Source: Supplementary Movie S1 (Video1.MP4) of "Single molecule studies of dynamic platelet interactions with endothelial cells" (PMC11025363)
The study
The authors build a microfluidic chip with a thin coverslip floor, grow a layer of human endothelial cells in its channel, and use microscopy to study how human platelets interact with that layer under flow and static conditions.

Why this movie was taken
It is a live test of the chip with platelets. The channel is seeded with a monolayer of HUVEC/TERT2 cells (an immortalised human umbilical vein endothelial line). Platelet concentrate diluted 1:10 in HUVEC/TERT2 medium was filled into only one of the two tube connectors, so hydrostatic force, not a pump, drives the flow. The flow direction in the image is not stated. Single bright-field panel, no fluorescent marker, no laser injury mentioned. Images were acquired at 0.48 Hz (about 2.1 s apart); the 401 frames would span about 14 min if none were omitted. No clock is printed. Scale bar 15 µm.

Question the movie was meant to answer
How do individual platelets behave over the endothelial monolayer in the chip, and can they be tracked from frame to frame?

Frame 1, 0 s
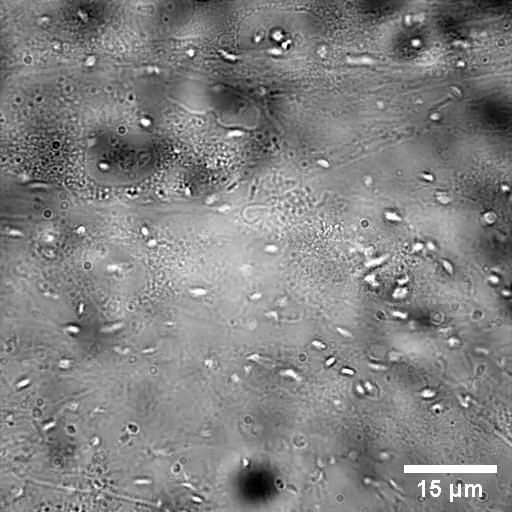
The floor of this chip is a living vessel lining: a HUVEC/TERT2 monolayer with human platelets suspended in the medium above it. From other work, healthy endothelium keeps platelets quiet by releasing nitric oxide and prostacyclin and by breaking down ADP with CD39. If the endothelium is activated it can display von Willebrand factor and P-selectin, which platelets catch through GPIb and PSGL-1; gaps would also expose matrix. The movie asks which platelets drift past, which pause and which stay, as a difference in liquid height pushes them along. That flow should weaken as the two levels equalise.

The endothelial cells look spread and flat: a smooth oval, probably a nucleus about 10 µm across, sits among densely granular cytoplasm rich in vesicles and organelles, and fine parallel fibres, probably actin bundles, cross neighbouring areas. Scores of platelets, bright refractile bodies about 2–3 µm long, already lie over the layer. Most are compact ovals or rods, as expected of discs seen at different tilts, with no obvious broad spreading. Most are single, but a few sit close together over one granular cell region, perhaps as small aggregates or by chance settling. A single frame cannot distinguish adhesion from slow drift or sedimentation, so whether these platelets are bound remains open.

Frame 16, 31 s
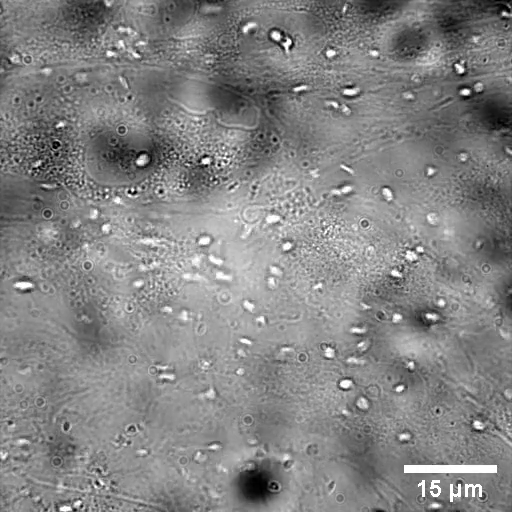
Most platelets are travelling over the endothelium without holding on to it. Nearly all of them have changed place in 31 s, while the nucleus, granules and fibres beneath stay put. The typical platelet moves at about 0.5 µm/s. Those in the loose group over the granular cell drift toward the side of the oval nucleus mostly at 0.5–0.9 µm/s, with one creeping at about 0.2 µm/s, and the group spreads apart on the way. My earlier suggestion of an aggregate there now looks less likely than platelets carried together.

Drift this slow fits a weak hydrostatic flow close to the floor, though brief tethers could also slow some platelets. Many alternate between rods and rounder outlines, as discs do when they tumble, and none clearly spreads.

Two exceptions stay in place while others pass. One is a bright pair over one endothelial cell; the other is a smaller, dimmer body over the monolayer about 50 µm away. They may be arrested platelets, perhaps held by GPIb on von Willebrand factor or by integrin αIIbβ3, but without a marker either could also be endothelial debris. The unmoving dark-rimmed rings probably belong to the monolayer or substrate.

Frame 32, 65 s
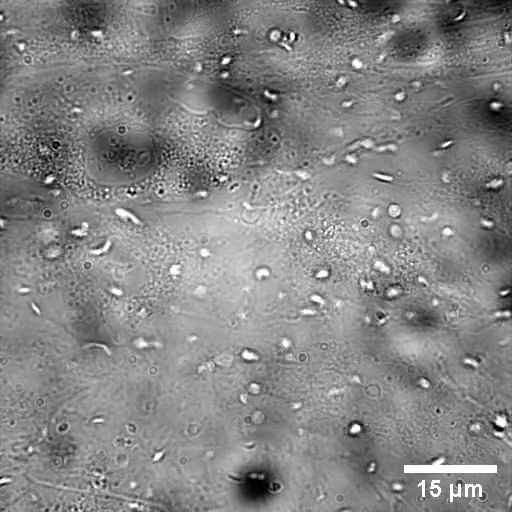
The platelets are still mostly sliding over the endothelium rather than settling, heading the same way as before, toward the side of the oval nucleus. Those I can follow tentatively cover about 0.2–0.8 µm/s, around the same typical 0.5 µm/s as in the first half minute, so the pressure head has not visibly run down. One over the central cell fades to a near stop, while another creeps over granular cytoplasm and then speeds up. Height above the cells could explain this spread, as could brief GPIb tethers. One platelet creeps at about 0.15 µm/s, often showing a round face, with no sign of spreading.

The bright pair turns out to be at least three bodies. Between about 40 and 50 s its second member opens into an oval and a thin rod while the round one stays beside them. Two platelets pass close by at this time and move on, so the third body was probably already there, folded against its neighbour. Members that swing while staying in place suggest loosely anchored platelets more than inert debris.

A few curved, roughly 4 µm bodies are now present, perhaps large or bent platelets. Several platelets also line up along the endothelial fibres, either by chance or possibly on a cell border or a VWF string.

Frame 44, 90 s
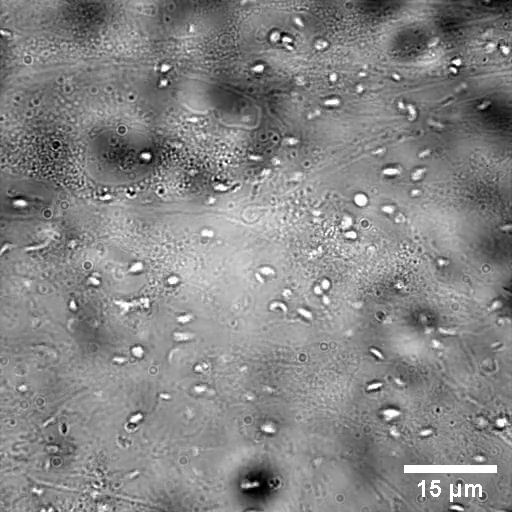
The platelets are still being carried over a non-adhesive endothelium. Several move at about 0.4-0.6 µm/s in the same direction as before, so there is no clear sign that the pressure head is running down. One now crosses directly over the oval nucleus without stopping.

The row along the endothelial fibres moves on and leaves them bare, so I no longer favour a VWF string there; those platelets were probably aligned by chance.

One round platelet behaves differently. It averages about 0.2 µm/s, nearly pauses midway, then picks up again while neighbours pass it. It stays round throughout, so it may be a disc gliding face-on or a sphered platelet. Slower fluid nearer the cells could explain the creep, as could short-lived GPIb bonds. Its brightening may only be a change in height through focus.

The held trio, one round body with an oval and a thin rod, remains in place with its members still shifting, which fits flexible anchorage. Elsewhere platelets briefly come close together, but none visibly spreads and no aggregate persists.

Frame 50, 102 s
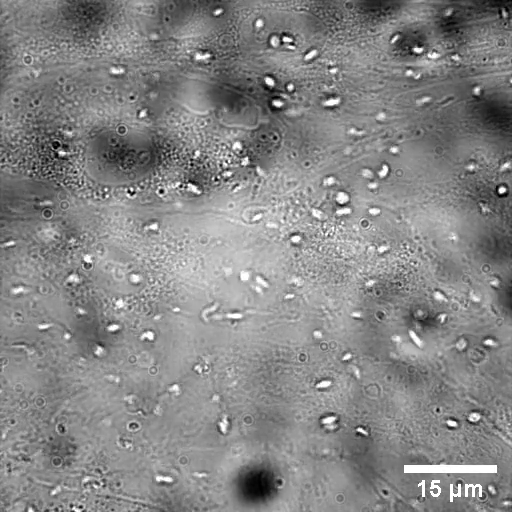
The platelets continue to ride the flow over an endothelium that captures almost none of them. Some I can follow move at about 0.6–1.1 µm/s, but these are the fast end of the population: the typical platelet still moves at about 0.5 µm/s, so the pressure head has neither risen nor visibly run down. The platelet above the oval nucleus has crossed it and moved on without arresting.

The round platelet still creeps at about 0.25 µm/s while a rod starting upstream overtakes it. Its fairly steady progress, without a clear stop, makes gliding in slow fluid near the cells more likely than stop-and-go GPIb tethering, though very brief bonds could be missed at 2 s sampling.

Three platelets draw near each other and travel on at similar speed with gaps between them, suggesting a shared streamline rather than αIIbβ3 bridging. One similar-looking rod replaces another at the same spot, so unchanged position alone does not prove adhesion. Over the dark patch of another cell, a pale disc that had been drifting slowly has hardly moved since about 94 s. The held trio remains through the interval, making it still the best candidate for anchored platelets.

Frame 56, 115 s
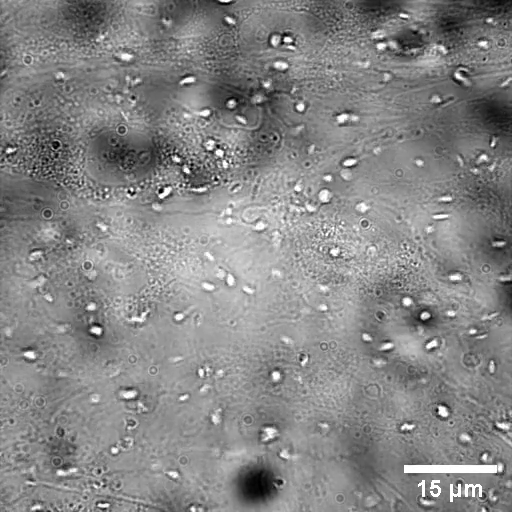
The endothelium still captures almost no platelets, and the flow sorts them by speed. Two that begin about 4 µm apart separate as one travels at roughly 1 µm/s and tumbles from oval to long rod, while the other manages about 0.6 µm/s and turns round. Neighbours differing this much suggests they ride at different heights in the shear, though weak transient bonds could slow one. The faster shows no sign of a failing pressure head.

The round platelet still creeps at about 0.2 µm/s without a clear stop, which continues to favour near-surface gliding. Platelets upstream close on it at about 0.5 µm/s and briefly form a slanting row. They move across the row rather than along it and their spacing changes, so a shared VWF string or aggregation remains unlikely.

The held trio persists. Over the dark patch of another cell, the pale disc that stopped at about 94 s is still there at 115 s and has become bright and round. A hold of 20 s beneath passing neighbours is a better case for a bond than a mere slow drift, though exchange with a platelet that came alongside at about 106–108 s is possible. I see no clear spreading.

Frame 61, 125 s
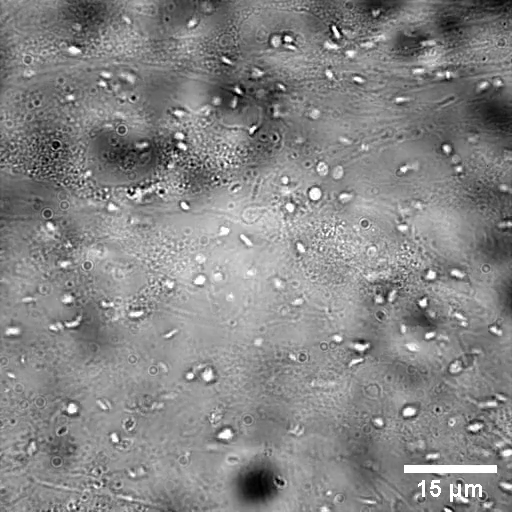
The endothelium still lets nearly all platelets pass, but one small patch now holds three that are creeping with their round faces showing. Two of them, including the slow one I have been following, move at only about 0.15 µm/s. The third arrives as a rod, turns round, draws level at up to about 0.8 µm/s, then slows. All remain about 2 µm wide, so they look like discs lying flat rather than spreading. Their shared slowness fits sluggish fluid close to that cell, although weak GPIb contacts there could look the same.

Speed also changes within single platelets: one over the granular central cell moves at roughly 0.3 µm/s, then nearly 0.7 µm/s as it elongates, perhaps by tumbling into faster fluid or breaking a brief tether. Elsewhere platelets keep travelling at 0.5–0.7 µm/s.

The round body over the dark patch holds until about 121 s and is gone from its spot by 125 s, so it paused for nearly 30 s and was then released. In other work, platelets translocate on VWF through a series of short-lived GPIbα bonds, some long enough to stop them for a while (PMC5021522); that could be happening here, but nothing in this movie reports a bond. The held trio persists.

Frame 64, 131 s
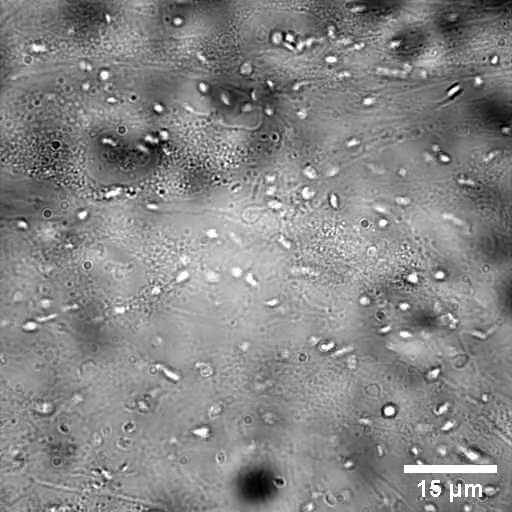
The endothelium still releases nearly every platelet, and speed varies sharply over a single cell. Of four roughly aligned platelets over the central cell, the rearmost travels at about 0.7 µm/s and closes on the next, while two others manage about 0.4 µm/s and one creeps at roughly 0.1 µm/s. Different heights in the shear would explain this, but weak GPIb contacts could brake the slowest. In the round-faced trio nearby, one drifts at about 0.3 µm/s and the others at 0.1–0.2 µm/s, so none has clearly arrested.

Near the dark patch of another cell, a large irregular body moves off at about 0.5 µm/s as a compact platelet, leaving a ring behind. The ring is probably part of the monolayer, so this was overlap rather than a spread platelet. Another platelet turns from oval to round without slowing, as a rotating disc would.

The three bodies of the held cluster persist, and two platelets have drawn close to it. Whether they are recruited or merely passing remains open.

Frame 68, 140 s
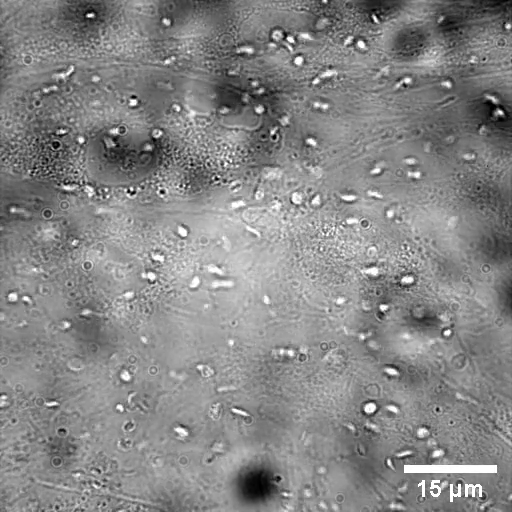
The slow, round-faced trio over one endothelial cell now breaks up. Two members accelerate from about 0.2–0.4 to 0.6–0.9 µm/s, and both blur and dim as they do. That fits platelets rising out of focus into faster fluid, so height in the shear probably set their earlier creep more than GPIb bonds did; their broad, faint outlines at the end should not be read as spreading.

The third does the opposite. It slows from about 0.3 µm/s to nearly zero in the last 4 s, staying round and about 2 µm wide, while neighbours upstream approach at up to 0.6 µm/s. A weak GPIb contact with the endothelium could hold it, but even the pause of nearly 30 s over the dark patch ended in release, so I would not call it arrest.

Elsewhere flow continues at 0.8–0.9 µm/s, and a bright spherical body glides steadily at 0.4 µm/s. The held cluster keeps its three bodies and the two platelets that came near have not joined it, which weakens recruitment.

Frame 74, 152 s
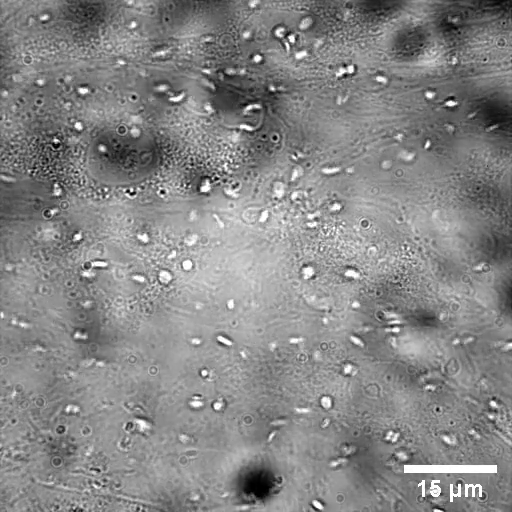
The platelet that had nearly stopped is creeping again, so it was not arrested. It moves about 3 µm in 12 s, roughly 0.2 µm/s, staying round while another follows close behind at similar speed. Slow fluid near the cell or brief GPIb contacts with the endothelium could both explain this.

One of its former neighbours regains focus within about 2 s yet runs on at nearly 0.8 µm/s before slowing beside the granular cell, which weakens my link between blur and faster fluid. Orientation may matter too: over the central cell, a platelet turns from slanting rod to round while slowing from about 0.45 to 0.25 µm/s, as expected if a disc settles flat near the layer, though weak bonds remain possible.

The endothelium still passes most platelets downstream. Two near the raised-looking cell rim become curved rods while travelling at 0.8–0.9 µm/s, more consistent with tumbling or bent discs than adhesive spreading. The held cluster of three persists, with no clear growth.

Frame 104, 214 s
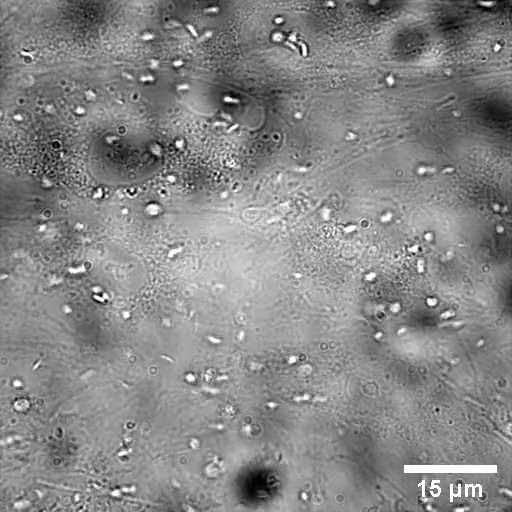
The held cluster captures a platelet from the flow. A rod-like platelet creeps up to it at only about 0.1 µm/s from about 160 s, while others pass at around 0.5 µm/s, and by about 173 s it touches the cluster's upstream end and stays. The cluster now has four bodies. From then to 214 s the newcomer bends into a curved rod and swings round from lying along the flow to lying across it, still joined at one end, so the contact works like a flexible hinge. In flow chambers, bound platelets recruit others through VWF or fibrinogen bridging αIIbβ3, often helped by ADP; that could be starting here, as could capture by GPIb on a sticky patch of the cell. I see no clear spreading. Another rod slides past the other side of the cluster at the same time and leaves, so contact does not always lead to capture.

The smaller anchored body about 50 µm away also stays, accompanied for about the first 45 s of this interval by a second compact body that later goes.

Near the granular cell, a bright round platelet drifts at roughly 0.4 µm/s, then about 0.7 µm/s as it becomes oval. That suits a disc tilting in the shear, though losing a weak GPIb tether could look similar. Platelets also keep crossing the oval nucleus without lasting arrest, and continued drift shows the pressure head has not run out.

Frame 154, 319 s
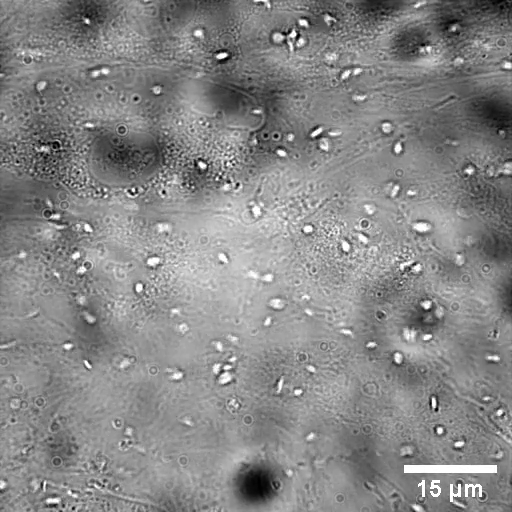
The endothelium keeps the enlarged cluster, and the captured platelet stays with it for the whole interval. At about 223–230 s the curved rod turns face-on in place and shows as a rounder body at the same end of the row. Four bodies are present at 231–250 s, near 267 s and again at 302 s and 319 s, although one looks pale for a while around 262–273 s. The open row folds up into a compact group, with the members drawing closer without spreading. Stable membership over about 145 s since capture points to bonds that hold, through GPIb or αIIbβ3 bridges, while the lack of further growth argues against sustained ADP-driven aggregation.

The other long-held body, about 50 µm away, does let go. It is in place until about 312 s and then leaves downstream within a few seconds. The tight group of platelets that crosses the same spot at 319 s arrives after it has left.

Other gatherings fail to last. About four platelets crowd over another cell's dark patch at 283 s, but only one or two are there by 302 s. Near that patch a granular, round body about 2 µm wide comes in from upstream after about 290 s, far more slowly than the other platelets.

The typical drift is still about 0.5 µm/s. The nucleus and granular cytoplasm stay put, with no visible retraction or gaps.

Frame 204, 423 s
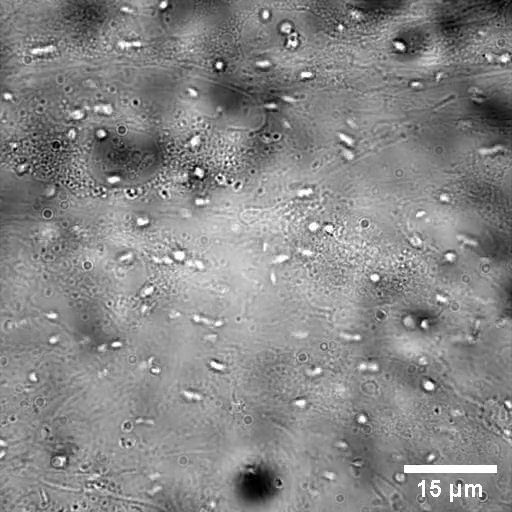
The adherent cluster loses a platelet. It still holds four compactly packed bodies at 371–387 s; then, from about 388 s, one of its members slides to the upstream edge, and by about 396 s it has broken away and is carried off past the others. Three remain at 423 s: the round body, an oval and a thin rod, one of them now showing as an outline. Release after minutes in the cluster is further evidence for reversible contacts, perhaps GPIb or αIIbβ3 that never became firm, rather than ADP-driven aggregation. Without a marker, the core could still include debris.

The tight group over the lower central region at 319 s was not anchored: it moves on together and has left its place by about 331 s. Platelets also crowd beside the oval nucleus around 371 s, but that group has dispersed by 387 s.

The granular round body near the other cell's dark patch keeps creeping, about 4 µm in two minutes or roughly 0.03 µm/s, more than ten times slower than the flow. That fits a loosely tethered platelet or fragment dragged over the cell.

Some platelets look long and lie along the drift direction at 423 s, but typical speed stays near 0.5 µm/s, so edge-on discs aligning in the shear explain this without a surge of flow. The monolayer shows no visible retraction or new gaps.

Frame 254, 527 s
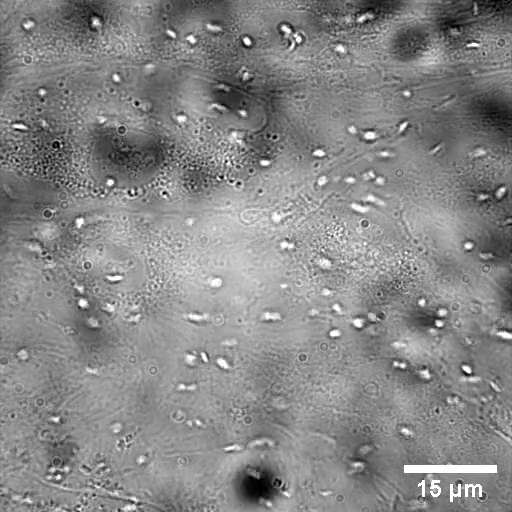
The adherent cluster appears to exchange one platelet for another. At about 437–444 s a member at its downstream edge stretches away, detaches and drifts off slowly, just as a platelet arriving from upstream reaches the opposite side and settles where the first had been. The incoming platelet may have knocked a weak bond loose or simply taken up the freed place. Membership therefore ends where it began, at three: a round body, an oval and a thin rod on the same patch of one cell. The larger groupings seen there between about 485 and 517 s come from platelets that pass close by and leave. Exchange without growth fits reversible capture, perhaps through GPIb or unstable αIIbβ3 bridges, rather than runaway ADP-driven aggregation.

Elsewhere, platelets over the oval nucleus and its granular cytoplasm are replaced between samples, and a crowd beside the lower-left cell at 510 s has largely dispersed by 527 s. About eight now lie loosely over the fibres near the central cell, too newly to judge. The granular round body beside the dark patch is still there.

The typical drift is about 0.5 µm/s or slightly above, so the flow has certainly not weakened, and many platelets look compact again. I see no clear spreading or monolayer retraction.

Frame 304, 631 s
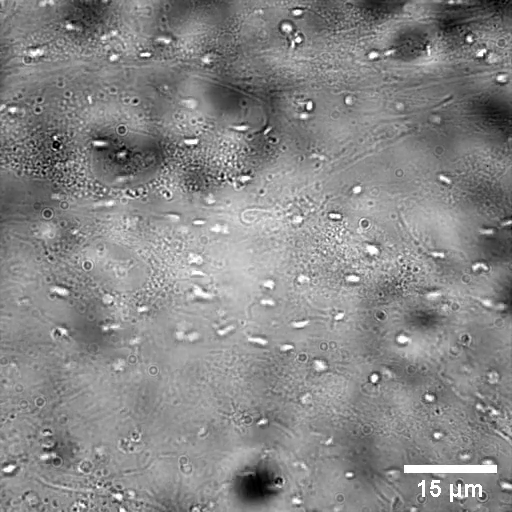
The endothelium still holds its lasting focus, and that focus has not grown. The same three bodies, round, oval and thin rod, stay on the same patch of one cell for another 104 s. Neighbours crowd around it at 579-596 s but pass on. This again fits a small core with weak or saturated edges rather than aggregation.

Upstream of the focus, one round platelet arrives slowly and then stops at about 617 s; it is still there at 631 s, dimmer but no wider, so it may be a disc held face-on. It is too soon to call this arrest.

The roughly eight platelets over the fibres were not captured: they have left by 544 s and the fibres are bare by 631 s. Elsewhere, a row across a dark cell patch at 544 s, a tight group near the granular cell at 579 s and several bodies back over that patch at 596 s are each gone by the next sample. Drift and settling therefore explain these gatherings better than αIIbβ3 bridging.

The granular round body beside that patch has finished its slow creep and stays within about 1 µm from 596 s on. It reached this place from upstream, so it is not an endothelial vesicle; a loosely tethered platelet or a cell fragment fits better. Platelets still show no clear spreading, the monolayer no visible gaps, and the drift has crept up to about 0.55 µm/s.

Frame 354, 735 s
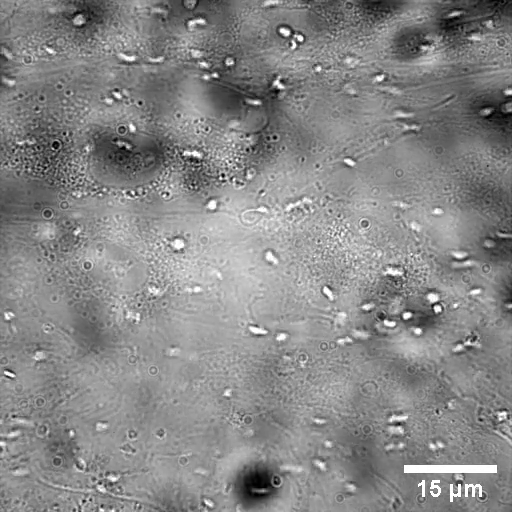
The endothelium keeps its lasting focus at the same size, while a second patch of monolayer draws platelets repeatedly. The focus still has its core of three on the same cell. Around 656–665 s a fine strand about 4 µm long trails from its rod-like member, mostly downstream; it could be a filopodium, or a membrane tether of the kind platelets pull out on VWF. Platelets crowding there around 666 s pass without joining, which again argues against sustained ADP-driven aggregation. The platelet that stopped upstream of the focus lets go at about 648 s, after some 30 s, and rejoins the flow.

Over the dark patch of another cell, two or three platelets are present in every sample from 666 to 718 s, then roughly six to eight lie loosely around it at 735 s. Their arrangement differs each time, so this looks like turnover rather than firm arrest. Local slow flow over uneven cell height could gather them, as could weak GPIb contacts if this cell displays VWF. One compact platelet at the patch's edge has kept its place since about 733 s, too briefly to judge.

The granular body beside that patch stays within about 1 µm even when platelets touch it, so it is held but flexibly, whether platelet or debris. The drift has risen to about 0.6 µm/s, and the monolayer shows no visible retraction.

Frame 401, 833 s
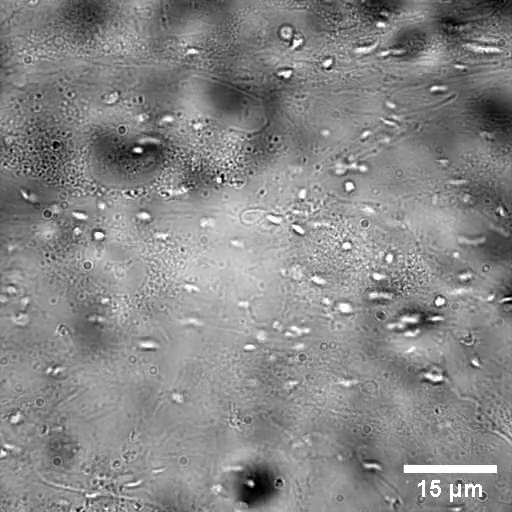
The endothelium has captured one more platelet. At the edge of the dark patch that kept drawing them, a compact, round body holds its place continuously from about 733 to 833 s while its neighbours are replaced. It shifts roughly 1 µm between 768 and 783 s, then holds. From about 779 s a thin process about 1 µm long sticks out from it, swings from across the flow to downstream by about 798 s, and a finer thread shows again near 820 s. That fits a filopodium or a membrane tether, perhaps on GPIb and VWF, and filopodia would mean early activation. The body stays about 2 µm across with its halo, so it has not spread.

The capture happens while the flow is strengthening, not failing: the typical drift has risen to about 0.65 µm/s, and long, streak-like platelets are commoner. A changing liquid-height difference or a drop in channel resistance could cause this; the movie does not say which.

The rest of the crowd was not captured: most have gone by 752 s and the patch is nearly bare at 783 s. The tight group over it at 833 s is still streaming through. The original focus remains at three bodies, the round one now ring-like, perhaps through tilt or focus. The granular body has stayed within about 1 µm for some 237 s. Elsewhere turnover continues over a largely non-adhesive monolayer with no visible gaps.

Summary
Human platelets drift over a HUVEC/TERT2 monolayer under a small hydrostatic head, and the endothelium captures very few. Most move toward the side of the oval nucleus at about 0.5 µm/s (roughly 0.1–0.9 µm/s), many switching between rods and rounder faces as tumbling discs do. The flow does not run down: typical speed stays near 0.5 µm/s until about 400 s, then rises to about 0.65 µm/s by 833 s. Height in the shear probably explains most speed differences, with brief GPIb bonds possible.

One focus lasts from 0 to 833 s on one cell. It resolves into three bodies by about 50 s, captures a fourth at about 173 s, loses one at about 396 s, appears to exchange one at about 440 s and ends with three. A smaller body about 50 µm away holds until about 312 s, then leaves. Two platelets pause for nearly 30 s (94–121 s and 617–648 s) and are released. Another attaches at about 733 s, holds to the end and puts out a thin process. No platelet clearly spread, no aggregate grew and the monolayer showed no visible gaps, which fits quiescent endothelium, though inhibitory signals were not measured.

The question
The movie answers partly. It shows that most platelets pass over the monolayer, with variable speed and changing orientation, while a few stay: compare the full turnover between 0, 102 and 140 s with the focus still present at 423 and 833 s. Tracking works for many platelets at about 2 s sampling, because they usually move about 1 µm, less than their own length, per frame. Crowding, focus changes and streaked fast platelets make some identities tentative. The description of this movie gives a mean of 5.8 µm/s for the first 30 frames. With the printed scale bar and 0.48 Hz, that would be a jump of about 12 µm per frame; I find no population moving that far, and get about 0.5 µm/s, so a tenfold difference in units or frame interval needs checking. Without height information or markers, the movie cannot fully separate slow near-surface gliding from weak adhesion, although holds of 30 s or more amid moving neighbours favour bonds.

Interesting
1. A single patch holds platelets reversibly: it gains, loses and exchanges members one at a time instead of growing. It may display VWF or P-selectin, or contain debris. I am confident of the capture at 173 s and the loss at 396 s, fairly sure of the exchange, and unsure of the core's composition. CD41, VWF and P-selectin labelling, with GPIb or αIIbβ3 blockade, would test this.

2. Held bodies behave as if hinged. The captured rod swings round on one end, a strand about 4 µm long trails from the focus at 656–665 s, and the platelet held from 733 s shows a thin moving process. These could be filopodia or membrane tethers. The focus's round body ends about 1.5–2 µm upstream of its start while the oval nucleus and dark-rimmed rings move 0.3 µm or less, so pivoting and turnover explain its shift better than cell movement. Confidence is moderate; a membrane dye and calcium imaging would test it.

3. Platelets repeatedly gather over another cell's dark patch, with a nearly 30 s pause at 94–121 s, crowds from 283 s and a lasting capture from 733 s. Cell height may slow the local fluid, or the surface may be weakly adhesive. I am fairly sure of these events, but not the cause. Inert beads in the same flow, height mapping and GPIb blockade would separate these.

